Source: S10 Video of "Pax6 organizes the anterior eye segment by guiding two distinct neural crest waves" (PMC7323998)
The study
The authors use live imaging, mutants, lens surgery and drugs in zebrafish embryos to study how neural crest cells contribute to the front part of the eye (anterior segment), and what Pax6 genes, the lens and TGFβ signalling do in it.

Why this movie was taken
It is part of a test of TGFβ signalling. The embryos carry Tg(corneaEndo:GFP), a line used as a reporter for the corneal endothelium, the neural crest-derived cell layer lining the inner surface of the cornea; the paper also describes GFP in annular ligament cells. Upper row: four control embryos in 0.5% DMSO (caption; the main text says 1%). Lower row: four embryos in 30 µM SB-505124, which blocks ALK4/5/7 kinase activity and so Smad2/3 phosphorylation. Each panel is an en face confocal view of one eye. GFP intensity is in pseudo-colour (bar at left: black low, then cyan, green, yellow, white high). One frame about every 11 min; printed clock 46.0 to 87.9 hours post-fertilisation (hpf). Scale bar 100 µm.

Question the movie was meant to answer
How does GFP reporter signal in the eye change over time, and does it differ between control and inhibitor-treated embryos in level, position or timing?

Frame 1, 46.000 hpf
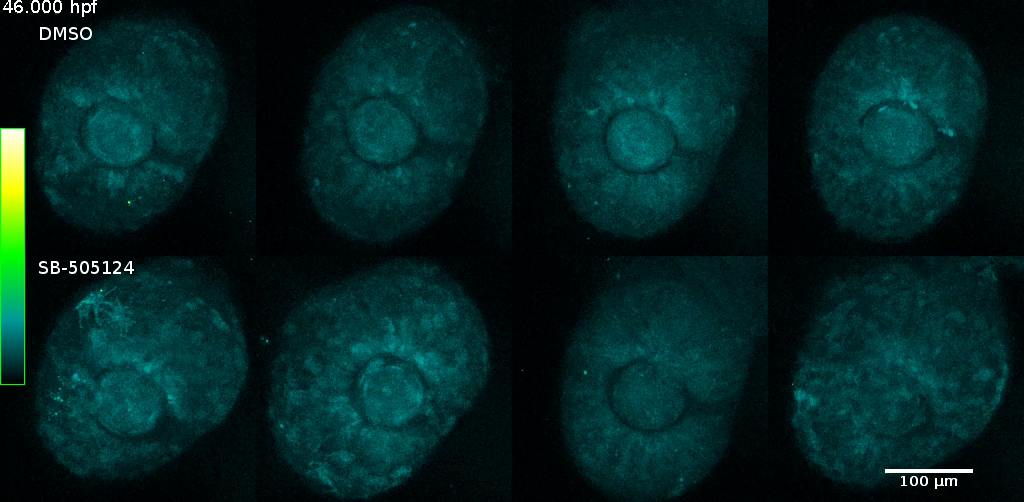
The front of each eye is about to build its cornea and drainage angle. Neural crest cells migrate from around the optic cup into the space between the surface ectoderm and the lens. In other work, some of them flatten into the corneal endothelium, which lines the inner cornea, while others settle at the iris-cornea junction as annular ligament. TGFβ ligands, some probably from the lens, act through ALK4/5/7 to phosphorylate Smad2/3. SB-505124 blocks that step, so the lower row asks whether crest cells need the pathway to reach this differentiated, reporter-positive state. The drug also hits Activin and Nodal receptors, so any effect would not be TGFβ-specific.

At 46 hpf, neither group shows an organised reporter-positive layer. Every eye has a weak, diffuse signal over the optic cup and lens, much of it probably autofluorescence or low background expression. The lens sits in the cup opening, and a groove running from it in several eyes is probably the optic fissure. A few brighter cells lie against the lens margin, clearest in the fourth control, and may be early-expressing crest cells. Three treated eyes look patchier, and one carries a branched cell of unknown identity away from the lens. These differences precede any clear endothelial signal, so they cannot yet be read as a drug effect.

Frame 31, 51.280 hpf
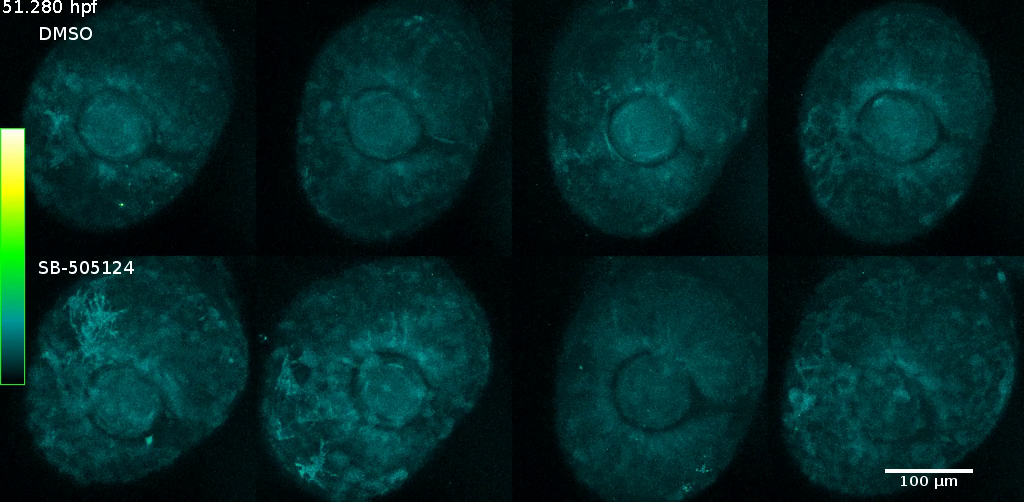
Branched cells are spreading over the front of the eye, but neither group has started to form an organised reporter-positive layer. In the first treated eye, the branched patch stays anchored, while its processes extend and retract and reach toward the lens. A similar network appears in the second treated eye and, more weakly, in three controls, mostly on the side of the lens away from the groove. That makes it hard to call the network drug-specific: it is stronger in two treated eyes, but the third treated eye has almost none.

These could be crest-derived cells exploring the surface, perhaps autofluorescent xanthophores, or sensory arbors; shape alone cannot decide. Compact bodies move from frame to frame near the groove of the first treated eye, and restless bright specks do so in the first control. In other work, macrophage precursors enter the eye through this fissure and gather near the lens (PMC8651297), so these are probably macrophages rather than settling crest cells.

The bright cells at the fourth control's lens now separate into two kinds. The one in the groove shuttles in and out and is gone within about two hours, like the other roaming cells. One weak cell at the lens edge, on the side away from the groove, holds its place throughout and remains a candidate early-expressing cell.

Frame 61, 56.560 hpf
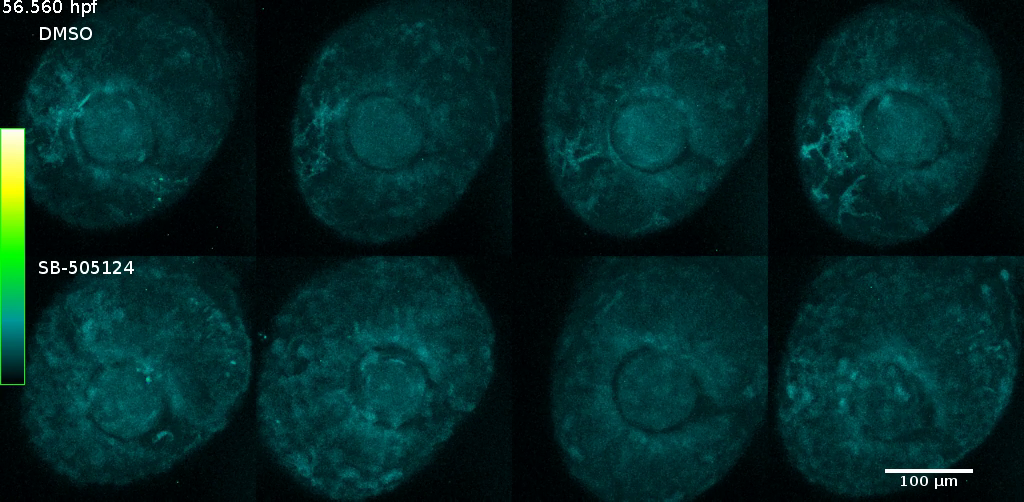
All four control eyes now carry branched cells on the side of the lens away from the groove, while the branched cells in the treated eyes lose their signal. In the fourth control, arbors that were faint at 51 hpf sharpen from about 52 hpf, then brighten and thicken as they approach the lens; the other controls follow over the next few hours. The first rim signal also appears: in the first control a short streak lies along the lens edge from about 54.5 hpf, beside the branched cells, and brightens by 56 hpf.

In the first treated eye the branched patch fades gradually in place, and the second eye's network blurs into background. This reverses the earlier difference, so the network is clearly not produced by the drug. Crest-derived cells may need ALK4/5/7 signalling to keep their reporter expression or shape, but the third treated eye never had a clear network, and ordinary turnover or cells leaving the imaged depth could also explain the loss.

In the first treated eye, at least two compact cells roam near the lens and groove, switching between rounded and branched shapes within an hour. That favours macrophages over settling crest cells. No eye has an organised endothelial layer yet.

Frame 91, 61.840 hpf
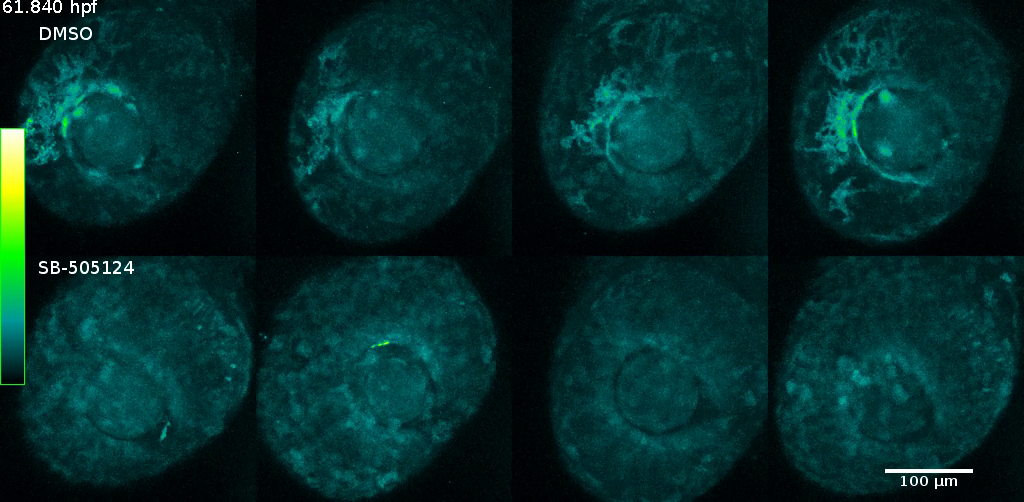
Crest-derived cells in the controls are probably starting to organise around the lens opening, as reporter signal joins into an arc along the lens margin. In the first control, the streak seen since about 55 hpf lengthens and brightens. The fourth control's arc appears by about 58 hpf and reaches roughly halfway around the lens by 61.8 hpf; those in the second and third are weaker. Beside it, branched cells pack densely against the lens, and new arbors appear farther around the eye. Cells aligning along the rim, or resident cells raising expression, could both build the arc. Its position could suit early endothelium, annular ligament or iris stroma, and reflective iridophores might add the brightest spots.

The fourth control also gains two compact reporter-positive spots over the lens by 58 hpf. One is the cell that has held its place at the lens edge since the start; it simply brightens, so activation here does not need a new arrival.

No treated eye forms a comparable arc or network, which strengthens the case for an ALK4/5/7 requirement, though delay remains possible. A few cells at the fourth treated eye's lens margin do brighten weakly, and the second gains a short, sharp streak beside the lens from about 61.3 hpf. The first treated eye's roaming cells dwindle to one still changing shape, consistent with a macrophage.

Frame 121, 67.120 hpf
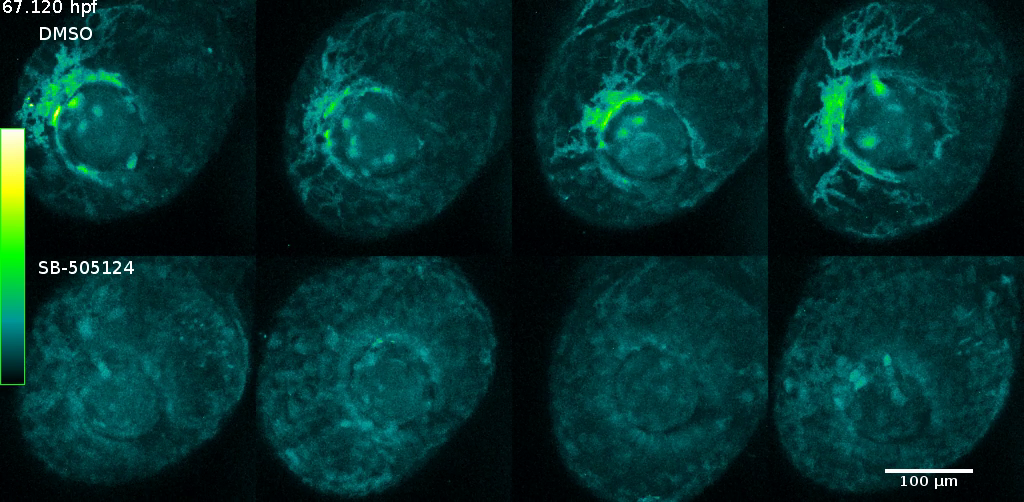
Control crest-derived cells are probably closing a ring around the lens opening while raising reporter expression in cells already there. In the fourth control, the dense patch beside the lens brightens steadily in place. In the third, expression climbs along the rim, most clearly after about 63 hpf. Its far lens margin gains a thin branched strand between about 63.6 and 64.5 hpf, which then thickens toward the groove; the fourth gains a weaker one. Such rapid appearance suits extending processes, or thin cells lighting up or entering focus, better than whole-cell migration.

Compact reporter-positive spots now lie over all four control lenses. Those that can be followed brighten roughly in place, suggesting local activation. In a closer wild-type movie of this line from the same study, flat polygonal cells with brighter centres tile the lens, so these spots are probably the thick, nucleus-bearing centres of early endothelial cells, with their thin edges still too dim to show a sheet.

Treated eyes still lack the arc and network, extending the case for ALK4/5/7 dependence. However, several cells near the fourth treated lens brighten, and the first gains a weak spot at its lens margin that stays fixed from about 63 hpf. Inhibition therefore does not silence every cell. The second eye's streak stays put and dims sharply only at 67.1 hpf; it never grows into an arc.

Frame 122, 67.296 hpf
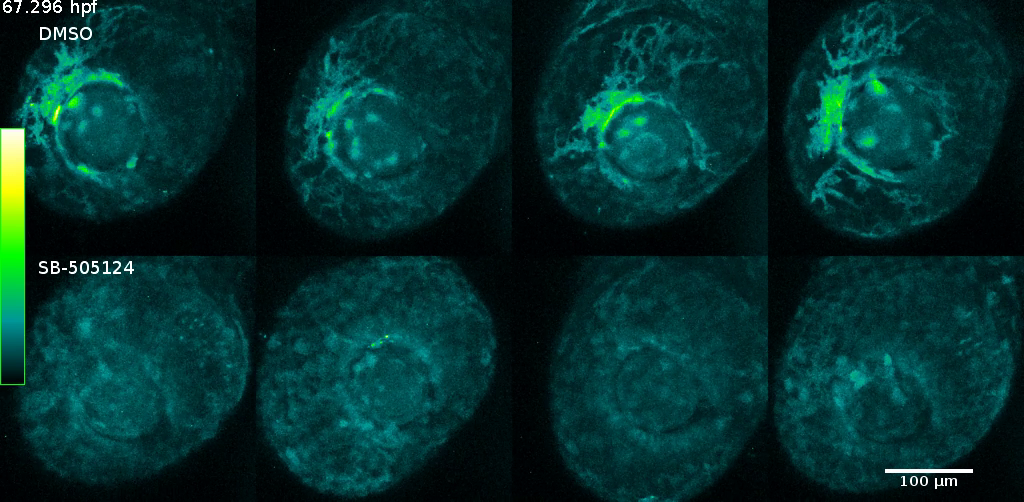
The control crest-derived cells hold their arrangement over these 11 minutes. The rim arc, the dense patches beside it and the compact spots over the lens keep their positions and nearly the same reporter level, as expected of settled cells that accumulate a stable GFP over hours. The branched cells' finest processes differ only slightly, no more than focus or noise could explain.

The informative change is in the second treated eye, where the streak at the lens margin returns as a row of bright specks in the same place, so its dimming lasted a single time point. GFP is unlikely to be lost and remade this quickly, so the specks probably reflect a change in focus or tilt, perhaps with light scattered by iridophore platelets. They are therefore weak evidence of endothelial differentiation under inhibitor. The other treated eyes still lack an arc; the fourth keeps its few brighter cells near the lens, and the first keeps its fixed spot at the lens margin.

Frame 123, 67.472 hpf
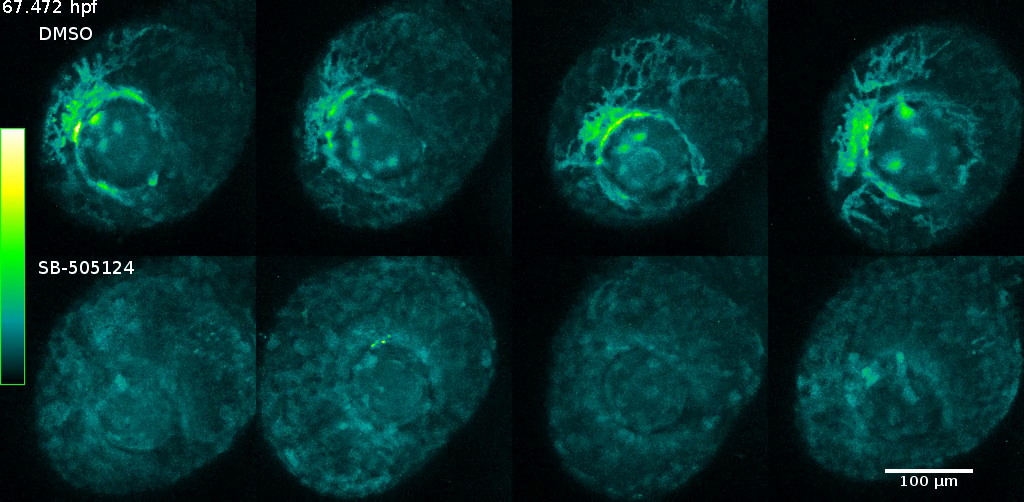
Control crest-derived cells hold their places around the lens over these 11 minutes. Each eye shifts or tilts as a whole, controls and treated together, and the control signal steps up slightly, so the specimens were probably refocused or remounted here. The rim arc, the dense patch beside it and the compact spots over the lens keep the same spacing, as expected of settled cells carried along with the eye. The spots' fixed pattern fits cells attached to the lens or to tissue directly over it. The third control's far-side strand now joins the rim arc more continuously, and the fourth's branches look crisper. Because the view changed, this probably reveals processes already present rather than new growth or expression.

Treated eyes still build no arc or network. The second eye's specks persist at the lens margin, and the fourth keeps its few brighter cells. The compact spot beside the first eye's lens has sat in the same place for about four hours, while the roaming cell was moving on the groove side. It is therefore a separate, settled cell with weak reporter expression, not the roaming cell.

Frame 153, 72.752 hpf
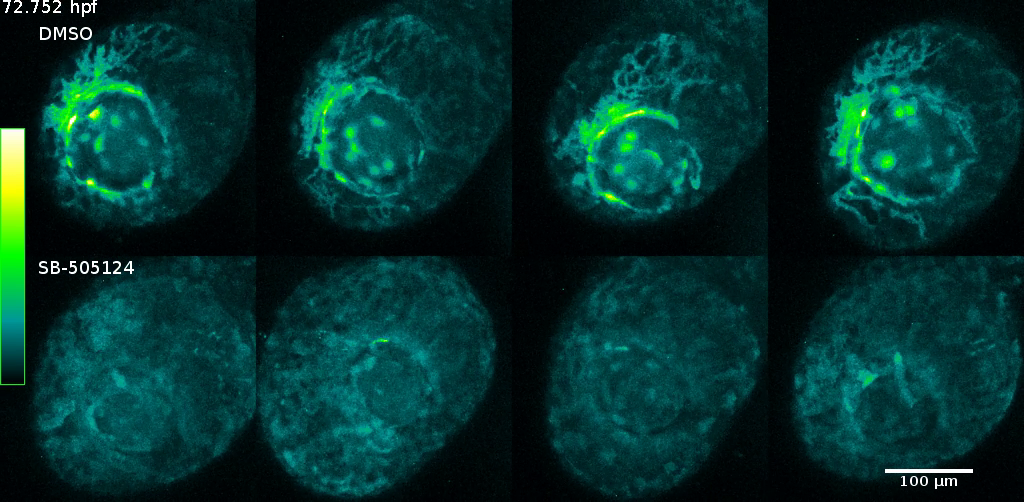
Control crest-derived cells keep strengthening the rim around the lens opening, but the ring is still being remodelled. In the third control, the far-side strand thins from about 69 hpf and parts from the arc by about 71 hpf. The arc then ends bluntly, while the far piece shortens into a thicker hook. This suggests a cell withdrawing its process or losing a contact. The other controls' rims brighten, and the second gains a short far-side streak.

Over the fourth control's lens, the cell that had sat near the lens edge since 46 hpf stretches into a bright bar at 70.6 hpf and is two adjacent spots by 71.2 hpf. That is probably a division within the young endothelium; local proliferation is thought to drive anterior segment growth in zebrafish (PMC1183199). A curved band also sharpens inside the third lens from about 70 hpf. Other lens spots mostly brighten in place.

Treated eyes now show the first, weak rim signal. The first gains a thin crescent at its lens margin at about 70-72 hpf, the third a small streak by 72 hpf, and the fourth's rim cells grow brighter. The second keeps its tiny streak. None has a continuous arc, so inhibition looks more like a delay than a block.

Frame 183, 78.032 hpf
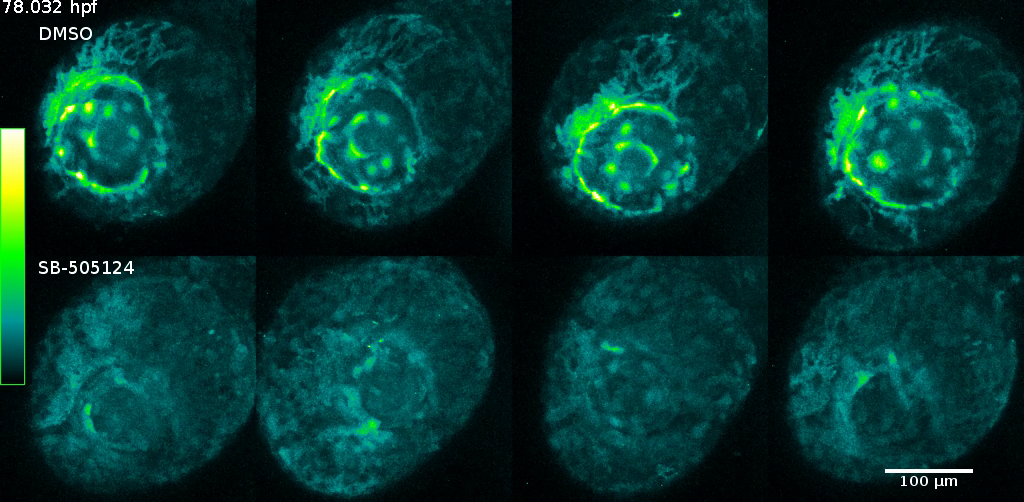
Control crest-derived cells are consolidating around the lens while some outlying branches disappear. Reporter signal strengthens along the groove-side rim, most in the second and third eyes. In the fourth, long branches next to the dense patch shorten and break up between about 74.5 and 76.3 hpf, and the third eye's far-side hook shortens into chunky pieces. Process retraction would explain both, though cell loss or movement out of focus could contribute. The two daughter spots in the fourth eye draw apart by about 75 hpf, and one settles at the rim.

In the second control, two neighbouring spots over the lens stretch into crescents and join as a curved band; the third eye's band brightens and lengthens. Because the band grows out of the spots, it probably consists of endothelial cells seen edge-on where the sheet bends over the bulging lens, although light from the lens core is not excluded.

Treated eyes gain local signal. The first eye's crescent and the third's streak brighten, the second builds a patch on its lens margin, strong from about 75.4 hpf, and a dim lattice of branched cells forms in the fourth, on the side away from the groove. Inhibition therefore leaves cells able to raise the reporter late, but there is still no ring.

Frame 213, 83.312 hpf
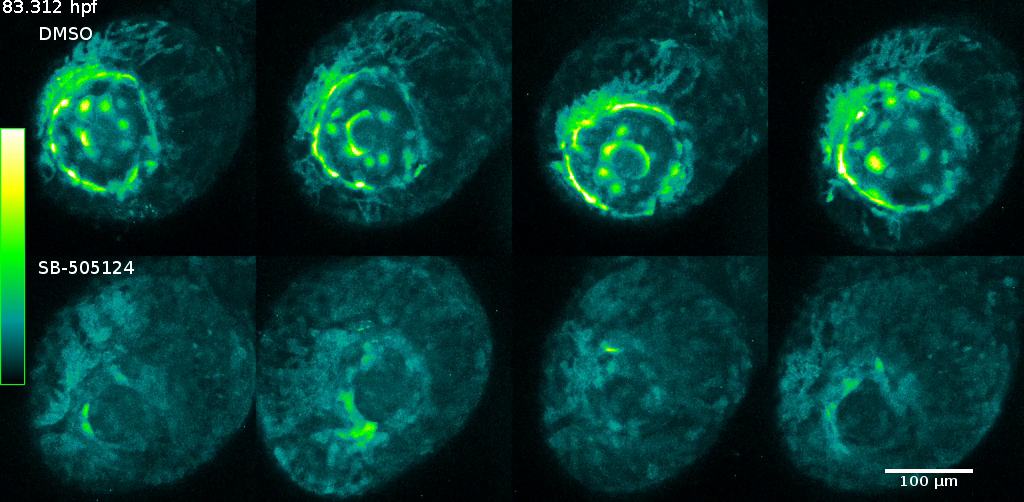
Control crest-derived cells keep the rim bright while remodelling it locally. In the third eye, the arc beside the dense patch forks at about 79 hpf and has parted into two offset ends by about 80.7 hpf, perhaps as neighbouring cells slide or lose contact, though a depth change could also separate overlapping cells. Its far-side pieces brighten and partly coalesce, while its outlying branches thin further. The curved bands inside the second and third lenses brighten, and the third wraps farther around the centre with spots set along it, as expected if endothelial cells encircle a central bulge of the lens.

Under inhibitor, the second eye's patch lengthens steadily along the lens margin into a short crescent, and the fourth's separate rim cells join into a thin one; the first eye's crescent persists. Cells there may be spreading, or neighbours switching on the reporter. Patchy or branched cells also thicken beside the lens in the first, third and fourth eyes, resembling the control network many hours earlier. This strengthens delayed or incomplete differentiation over an absolute block. Treated lenses still lack the bright spots and inner band, so the endothelial sheet over the lens seems more affected than the rim.

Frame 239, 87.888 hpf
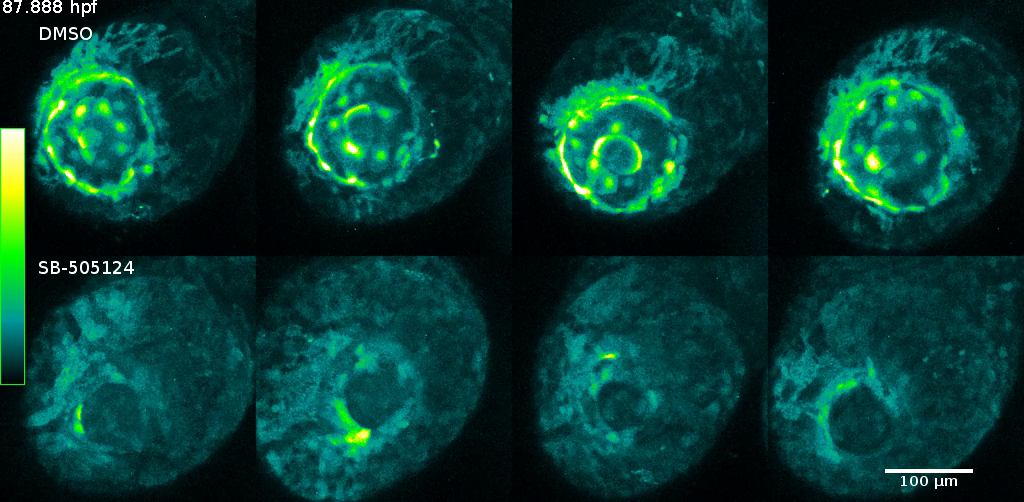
Control crest-derived cells largely hold the lens rim they have built, while some nearby cells stay mobile. In the second control, a slender cell that hugged the far-side rim stretches away from it by about 84 hpf and keeps switching between compact and branched shapes just outside it. It is probably a macrophage, perhaps carrying engulfed GFP, though a detaching crest cell is possible. The third control's far-side pieces merge further, and its inner band nearly encircles the lens centre, about 50 µm across. The second control's band separates into two crescents, probably as its cells or the lens tilt move.

Under inhibitor, the fourth eye's crescent thickens and the second's patch reaches control brightness. The third eye's margin cells, lit since about 80 hpf, brighten further, and by 86 hpf they surround a dark disc. All four treated eyes now have rim signal and weak branched or patchy cells beside it, but no complete ring or bright lens spots. Strong signal covers about 950-2,700 µm² per treated eye against 6,200-9,600 µm² in controls. Across the movie, ALK4/5/7 inhibition weakens and delays the reporter pattern rather than abolishing it. Whether it impairs crest arrival, differentiation, survival, general growth or the transgene itself remains open.

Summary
In other work, neural crest cells migrate between surface ectoderm and lens, then become corneal endothelium or annular ligament. ALK4/5/7 receptors pass TGFβ-family signals to Smad2/3, and the inhibitor blocks that step. At 46 hpf neither group has an organised reporter-positive layer; branched cells seen early in two treated eyes fade by 56.6 hpf. In controls, branched cells spread from about 52 hpf, and an arc forms at the lens rim at 55–62 hpf. Compact spots appear over the lens from about 58 hpf in the fourth control and over all four lenses by 67 hpf. The rim then brightens and extends into a nearly complete but uneven ring by 78–88 hpf, while some processes shorten or part. Most brightening happens in place, which suggests reporter accumulation in settled cells. Treated eyes show only weak, isolated cells until about 70 hpf (66 hpf in the fourth), then gain short crescents or patches at the rim and a faint network beside it. The cells' identities, and whether the reporter marks endothelium everywhere, remain unproven.

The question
The movie answers partly. It is clear on the pattern: control signal rises early, encircles the lens and includes spots over it (61.8, 67.3, 78.0 and 87.9 hpf). Rim signal passes the same level (0.4 of the display scale) at 60–65 hpf in controls and 71–76 hpf in treated eyes, a delay of roughly 6–16 hours. Strong signal finally covers 6,200–9,600 µm² per control eye and 950–2,700 µm² per treated eye, in partial crescents or patches without bright lens spots, although small areas in the second treated eye reach control brightness. All four eyes per group follow this trend; the fourth treated eye starts earliest. The movie cannot say whether inhibition affects crest arrival, differentiation, survival, general growth or the transgene, and it cannot assign the effect to TGFβ alone, since Activin and Nodal receptors are also hit.

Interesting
1. The compact spots over control lenses are probably the thick centres of flat endothelial cells. A closer wild-type movie of this line shows polygonal cells with bright centres tiling the lens. One spot traced from 46 hpf divides at about 71 hpf, neighbouring spots in the second eye join into a curved inner band, and the dim signal between spots rises in controls but hardly in treated eyes. I am fairly confident of the sheet, less so of the band. Nuclear and membrane labels with a lens marker would decide.

2. Late crescents and patches in treated eyes form mainly on the half of the rim facing away from the groove and on its flanks, where control rims are first and brightest. A regional cue or crest entry route may survive inhibition. I am moderately confident, given four eyes. Tracking a general crest reporter, with drug washout, would separate arrival from activation.

3. The dark disc in treated eyes by 87.9 hpf need not mean a small lens. The third eye's disc is about 55 µm wide, although its lens outline measured about 90–100 µm at 56.6 hpf, and it is close to the roughly 50 µm inner bands of the second and third controls. It may mark a central bulge of lens left bare of reporter-positive cells, with tissue lying over the lens edge. A similar bare disc appears in the study's pax6b mutant movie. I have moderate confidence; optical sections through lens and cornea would test it.

